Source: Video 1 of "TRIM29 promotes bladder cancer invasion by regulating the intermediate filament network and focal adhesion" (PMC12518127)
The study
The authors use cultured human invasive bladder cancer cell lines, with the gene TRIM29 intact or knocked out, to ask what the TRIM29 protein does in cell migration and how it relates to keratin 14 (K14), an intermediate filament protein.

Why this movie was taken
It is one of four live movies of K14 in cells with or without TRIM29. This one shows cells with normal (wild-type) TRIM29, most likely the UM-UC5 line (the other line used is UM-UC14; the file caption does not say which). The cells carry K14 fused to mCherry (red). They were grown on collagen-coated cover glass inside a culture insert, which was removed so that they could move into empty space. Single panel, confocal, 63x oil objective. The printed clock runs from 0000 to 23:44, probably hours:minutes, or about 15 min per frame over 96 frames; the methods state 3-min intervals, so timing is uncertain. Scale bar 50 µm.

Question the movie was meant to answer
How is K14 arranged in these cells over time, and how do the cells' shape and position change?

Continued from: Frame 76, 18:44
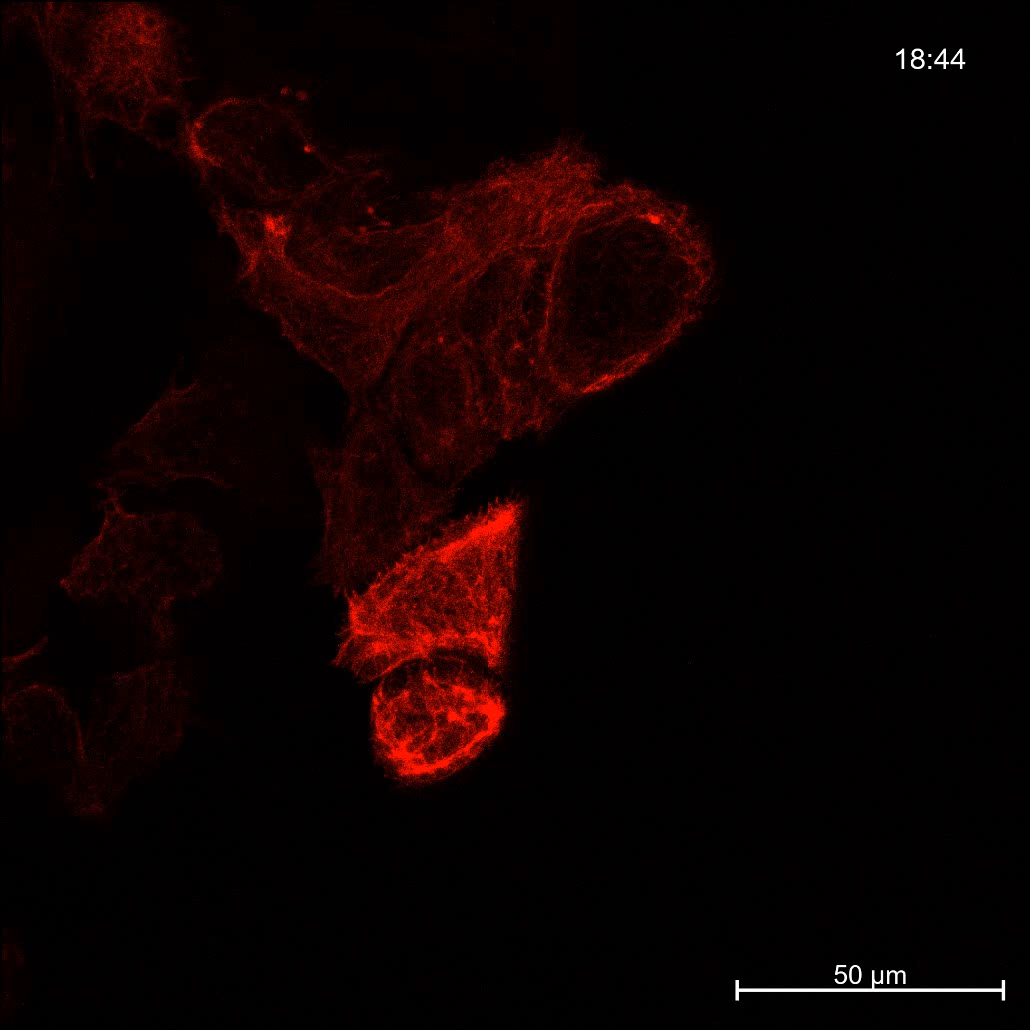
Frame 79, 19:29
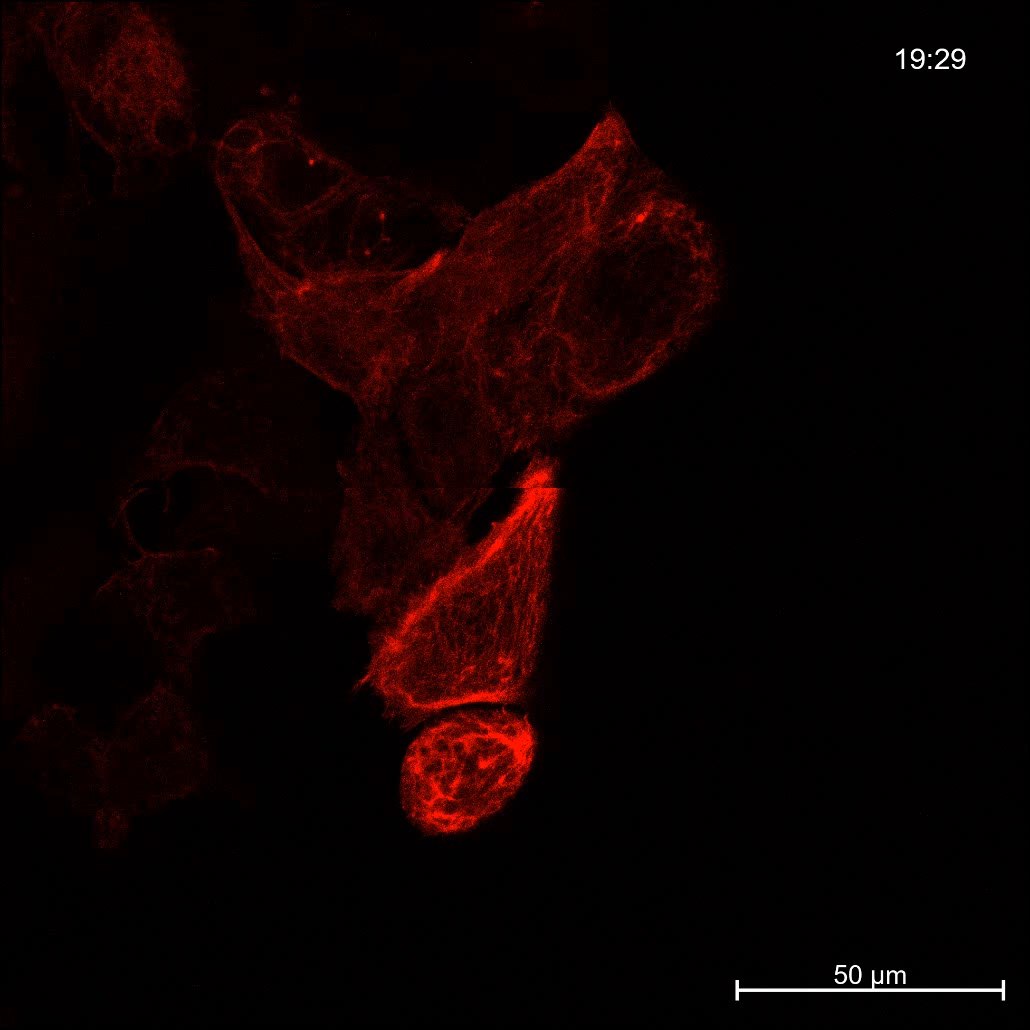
The inner bright sister polarises and stretches, advancing a pointed corner toward the upper group while its sister end moves the other way. Its front gains roughly 8–10 µm and the cell lengthens from about 44 to 53 µm. The neighbour-facing K14 cable loosens at 18:59, then re-forms along the whole side by 19:14, as a new bundle frames the sister boundary and long strands align along the free edge. Tension probably aligns existing filaments, since K14 follows several loaded edges.

The outer sister contracts to a tight K14 ring at 18:59, then reopens into coarse mesh, moving about 10 µm overall. K14 strands spanning the cleft mostly disappear, suggesting weaker desmosomal coupling, although thin K14-free contacts could persist.

The upper follower narrows into a K14-filled point, advancing about 11 µm and overtaking the nearly stationary leader along one side. The leader's K14 rim loosens without rounding, weakening my mitosis suggestion. Behind them, a dim cell withdraws about 5 µm from its rear neighbour.

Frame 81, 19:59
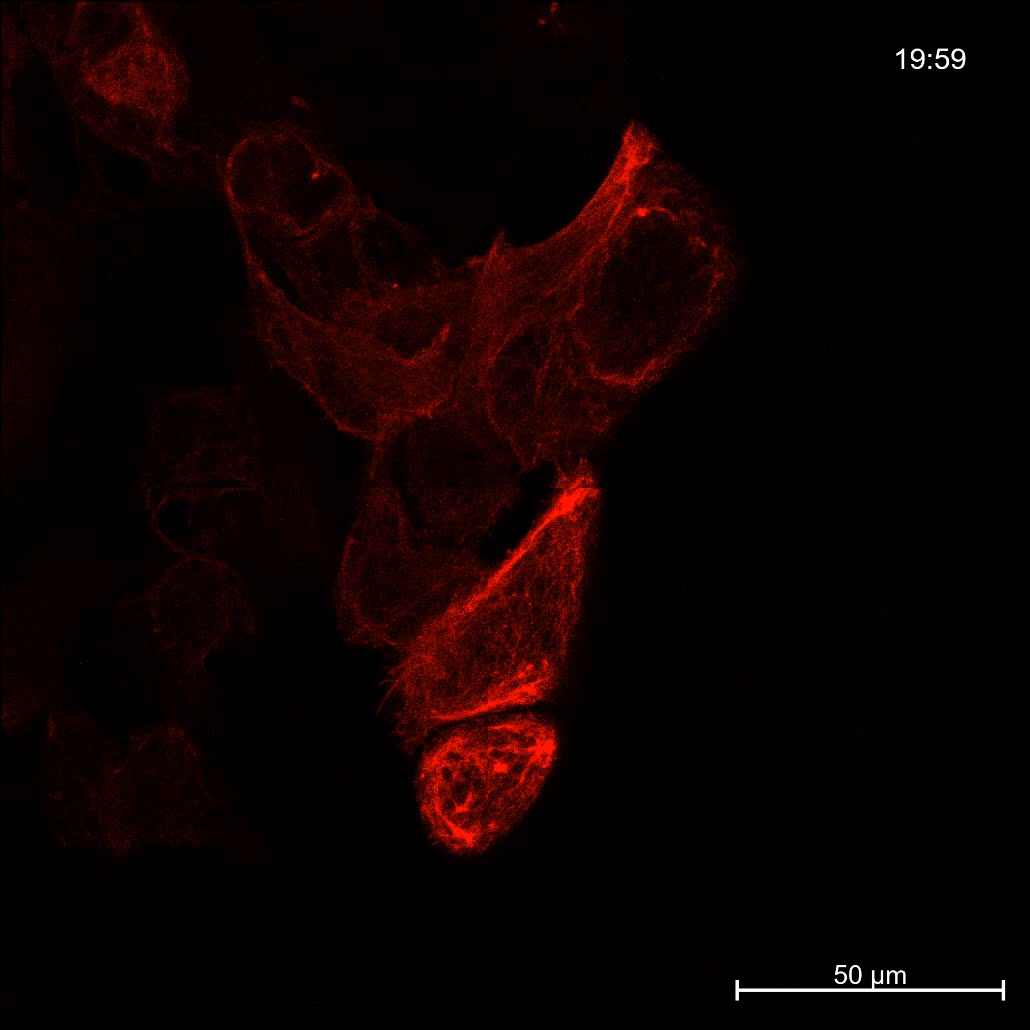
The cells now change shape more than they gain ground, with K14 gathering along edges that look loaded. The upper follower stops overtaking the leader: its free side is drawn from nearly straight into a deep concave curve, while K14 brightens at its tip and along the curve. This is probably contraction between two anchored corners. Behind it, a cell's K14 cable retreats steadily by about 14 µm and bends into a hook, as dim K14 mesh from its sheet-side neighbours fills the space.

The inner bright sister's point moves about 8 µm outward, lengthening the cell slightly. Its free-edge strands loosen into mesh by 19:44, while K14 thickens at the free end of the sister boundary, so filament alignment reverses within minutes. The outer sister becomes teardrop-shaped, with a dense K14 corner, and the cleft persists.

Farther back, a flat dim cell becomes a compact oval, by contraction or early mitosis. Many cells share a 2–4 µm outward shift, so registration may add to apparent migration.

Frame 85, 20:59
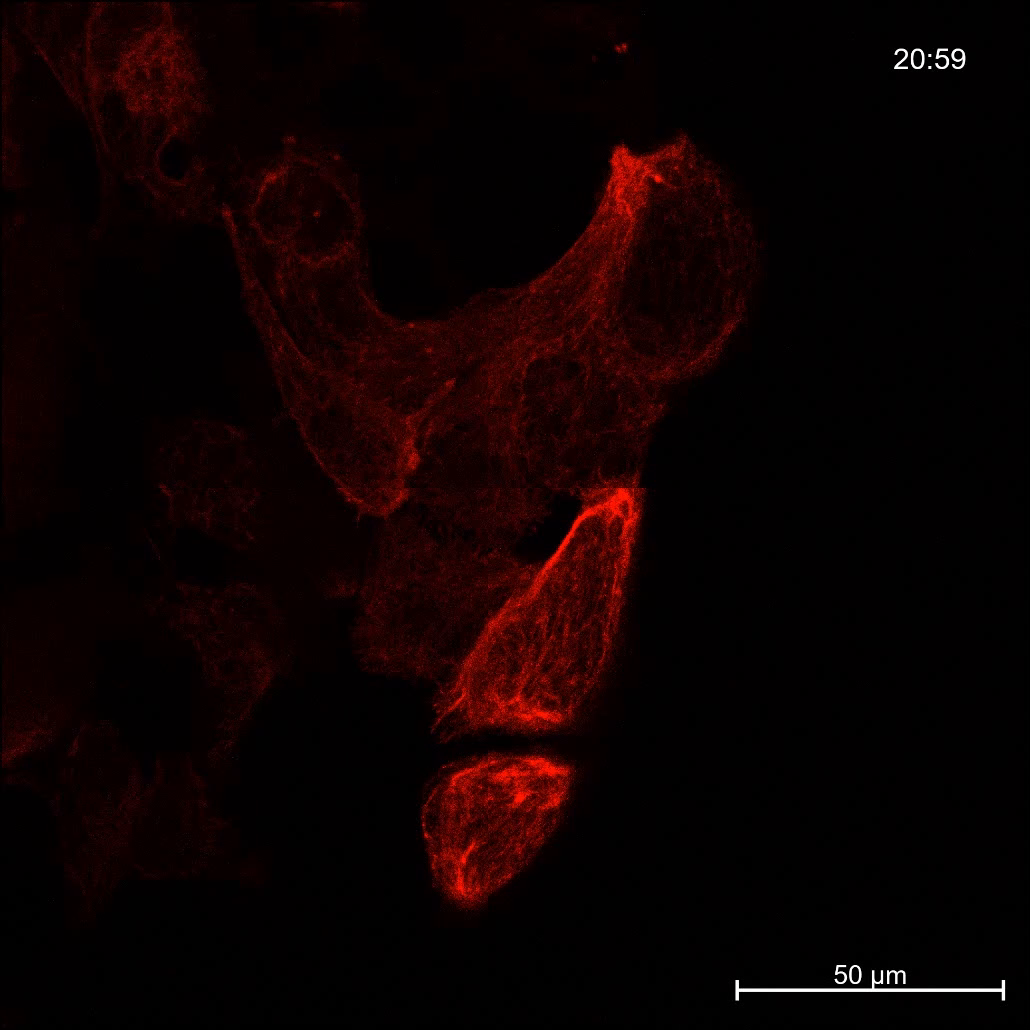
The bright sisters separate as the outer one elongates and moves away, while the upper cells pull into a shared arc. The outer sister turns its K14 ring into lengthwise strands, ending in dense K14 at its far pole and cleft-side corner. That pole moves about 10 µm, and the cleft widens from roughly 2 to 4 µm, mostly after 20:14. No K14 spans it by 20:59, supporting weak desmosomal coupling. The inner sister narrows, its mesh aligning into long strands as its boundary bundle spreads, probably by tension along its axis.

The follower's concave edge becomes one smooth curve continuing into cells behind, its K14 strands converging on the tip. Contractile load is probably shared across junctions. Behind, the hooked-cable cell pushes a K14-rich end about 14 µm toward the lower group.

The upper leader moves only about 3 µm while the lower cells move about 7–8 µm, partly in different directions, so most of this is cell movement rather than a shift of the whole field. Neither compact dim oval visibly divides, and one respreads, making my early-mitosis suggestion less likely.

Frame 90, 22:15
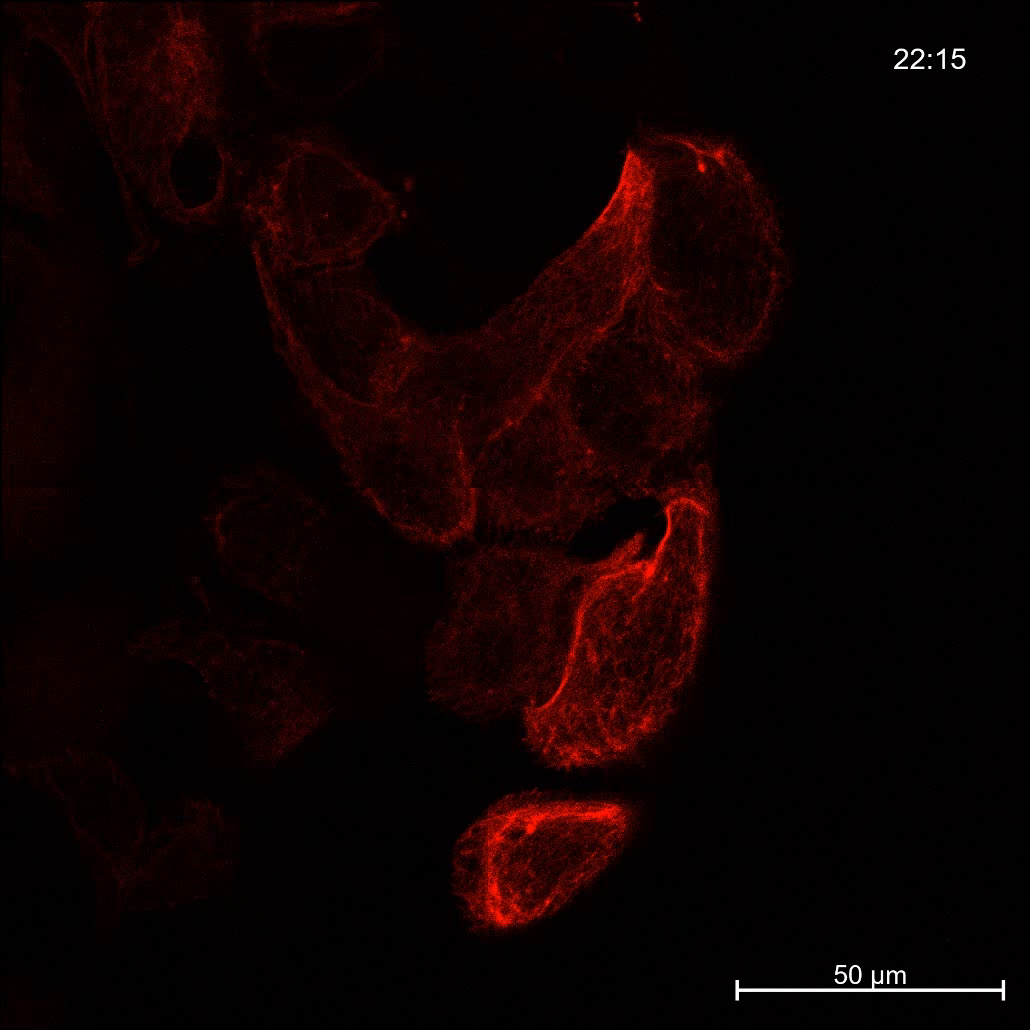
The inner bright sister trades its stretched, lengthwise K14 for a mesh anchored along its sheet-side neighbour. It pulls up a pointed rear spike after 21:29, and the boundary bundle facing its sister opens into a broad, bristly edge, probably a respreading margin. The K14 cable beside the dim neighbour bends after 21:45 into two concave curves meeting at a cusp, where K14 extends into a short spur by 22:15. A cable scalloped like this suggests contraction between points of adhesion, probably including a junction with that neighbour.

The outer sister gathers K14 into a hooked arc along its cleft and sheet-facing sides by 21:29, while a fainter fringe spreads about 6 µm beyond it, again consistent with bundling behind a thin lamella. The cleft widens a little further, to about 5–7 µm.

K14 at the follower's tip sharpens against the leader, whose interior clears within a thin rim; early rounding is possible. The lower cells move roughly 10 µm, the upper ones only 2–4 µm, so little of this can be a shift of the whole field.

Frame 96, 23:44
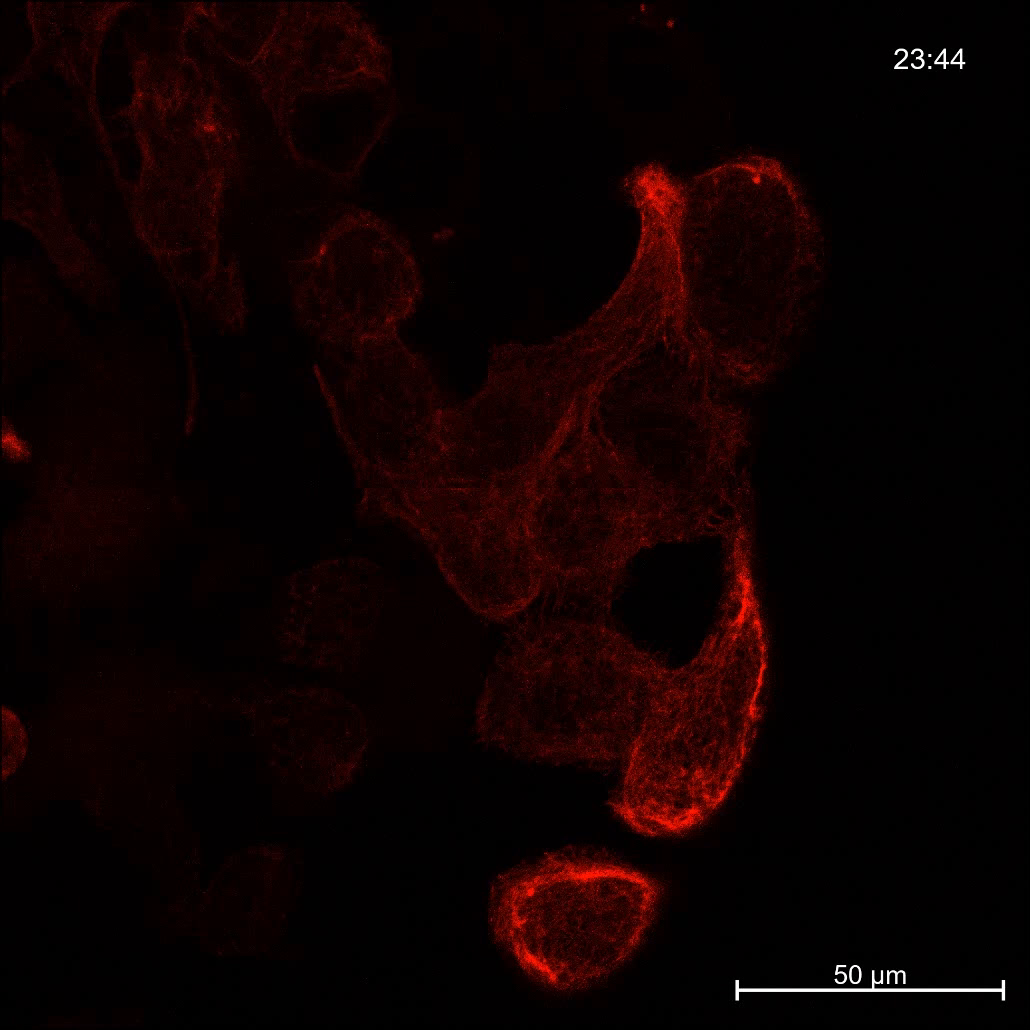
The inner bright sister shifts its K14 from the neighbour-facing side to its free edge as it stretches into a curved, tapered cell. The scalloped cable crumples at 22:29 and is fine mesh by 22:45, while the K14-free gap beside it widens to about 20 µm by 23:15–23:29. K14 then gathers in the narrow stalk still reaching the upper group and along the outer margin, probably following the tension that stalk now carries. The gap could be lost contact or an unlabelled round cell. Fine strands link the dim neighbour to the upper cells, perhaps at desmosomes.

The outer sister's hooked arc extends toward a ring as the cell rounds, its thin fringe persisting. Fine K14 strands from its margin bridge the cleft to its sister around 22:45–23:00, then are gone by 23:44, so contact may re-form briefly without holding. The follower's sharp tip becomes a K14-rich knob by 23:44, as expected of a tip retracting or losing hold. The leader stays broad for 90 minutes, so the early rounding I suggested looks unlikely.

A shared shift of up to about 7 µm, collective or a registration error, contributes to the apparent advance. Polarity, again, is brief: these cells re-bundle K14 within an hour.

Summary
Invasive bladder cancer cells spread onto open collagen while repeatedly rebuilding their K14 network. K14 bundles gather along margins, corners and probable nuclei, then reopen into mesh within an hour. Actomyosin tension and actin flow probably drive this, with filaments bearing load between adhesions.

The two bright edge cells first advanced with opposite K14 polarity (to 06:00). Both then rounded, K14 becoming a dense shell (lower cell, 08:15), and divided by 09:30. Daughters rebuilt filaments within about two hours and resumed moving. About eight divisions were visible by 17:00, and a round gap that became two-lobed (14:29) suggests another in an unlabelled cell, so proliferation and migration together expanded the group. From 18:44 to 23:44, cells mainly stretched, contracted and changed contacts: the lower bright sisters separated, and the upper follower formed a K14-rich concave edge.

From 0000 to 23:44, the upper front advanced about 75 µm and the lower bright lineage about 120 µm. After 17:45 the lower cells moved roughly twice as far as the leader, so registration error cannot explain most of the late advance, though some shared shift may be included.

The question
The movie answers this clearly for description and only partly for mechanism. K14 stays filamentous in interphase, as mesh plus bundles at loaded-looking edges (0000, 18:44), rings around probable nuclei, or arcs behind a thin fringe (15:29, 23:44). It becomes a shell in mitosis (08:15). Cells change from broad and polygonal to round, then to elongated, tapered or oval forms, moving outward in uneven steps with loose contacts. Advancing cells carried dense K14 in front or behind, so its position did not predict direction. Only K14 is labelled, and few cells are seen; unlabelled neighbours may shape some margins. TRIM29's role cannot be judged without the knockout movies, and speeds depend on the uncertain clock.

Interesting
1. K14 takes different mitotic forms: at 15:29 one round cell has a smooth shell and another bright specks. The speckled cell stayed round for about three hours (12:45–15:59) before probable daughters appeared, against 45–60 minutes for the bright cells; discrete specks appeared only in the last hour. Incomplete solubilisation, or a mitotic delay, could explain this. I am confident of the forms and duration, unsure of the link. Test with a histone marker, phospho-keratin staining and FRAP.

2. The sisters lost K14 strands across their cleft (18:14–19:29) before it widened (20:59); fine strands bridged it again briefly (22:45–23:00). Weakening desmosomes may permit detachment, but K14-free contacts could persist. Confidence is moderate for the order, low for cause. Test with desmoplakin and E-cadherin reporters, or by stabilising desmosomes.

3. K14 formed cables along concave edges, one continuing across several cells (20:59), suggesting load shared through junctions. Other rounded hollows (14:14, 16:15) may instead be neighbours indented by unlabelled mitotic cells, as rounding cells do in other epithelia [PMC4696517]. Confidence is moderate; actin, force and unlabelled cells are unseen. Test with a membrane dye, actin and myosin reporters, laser cutting, myosin inhibition and traction measurements.

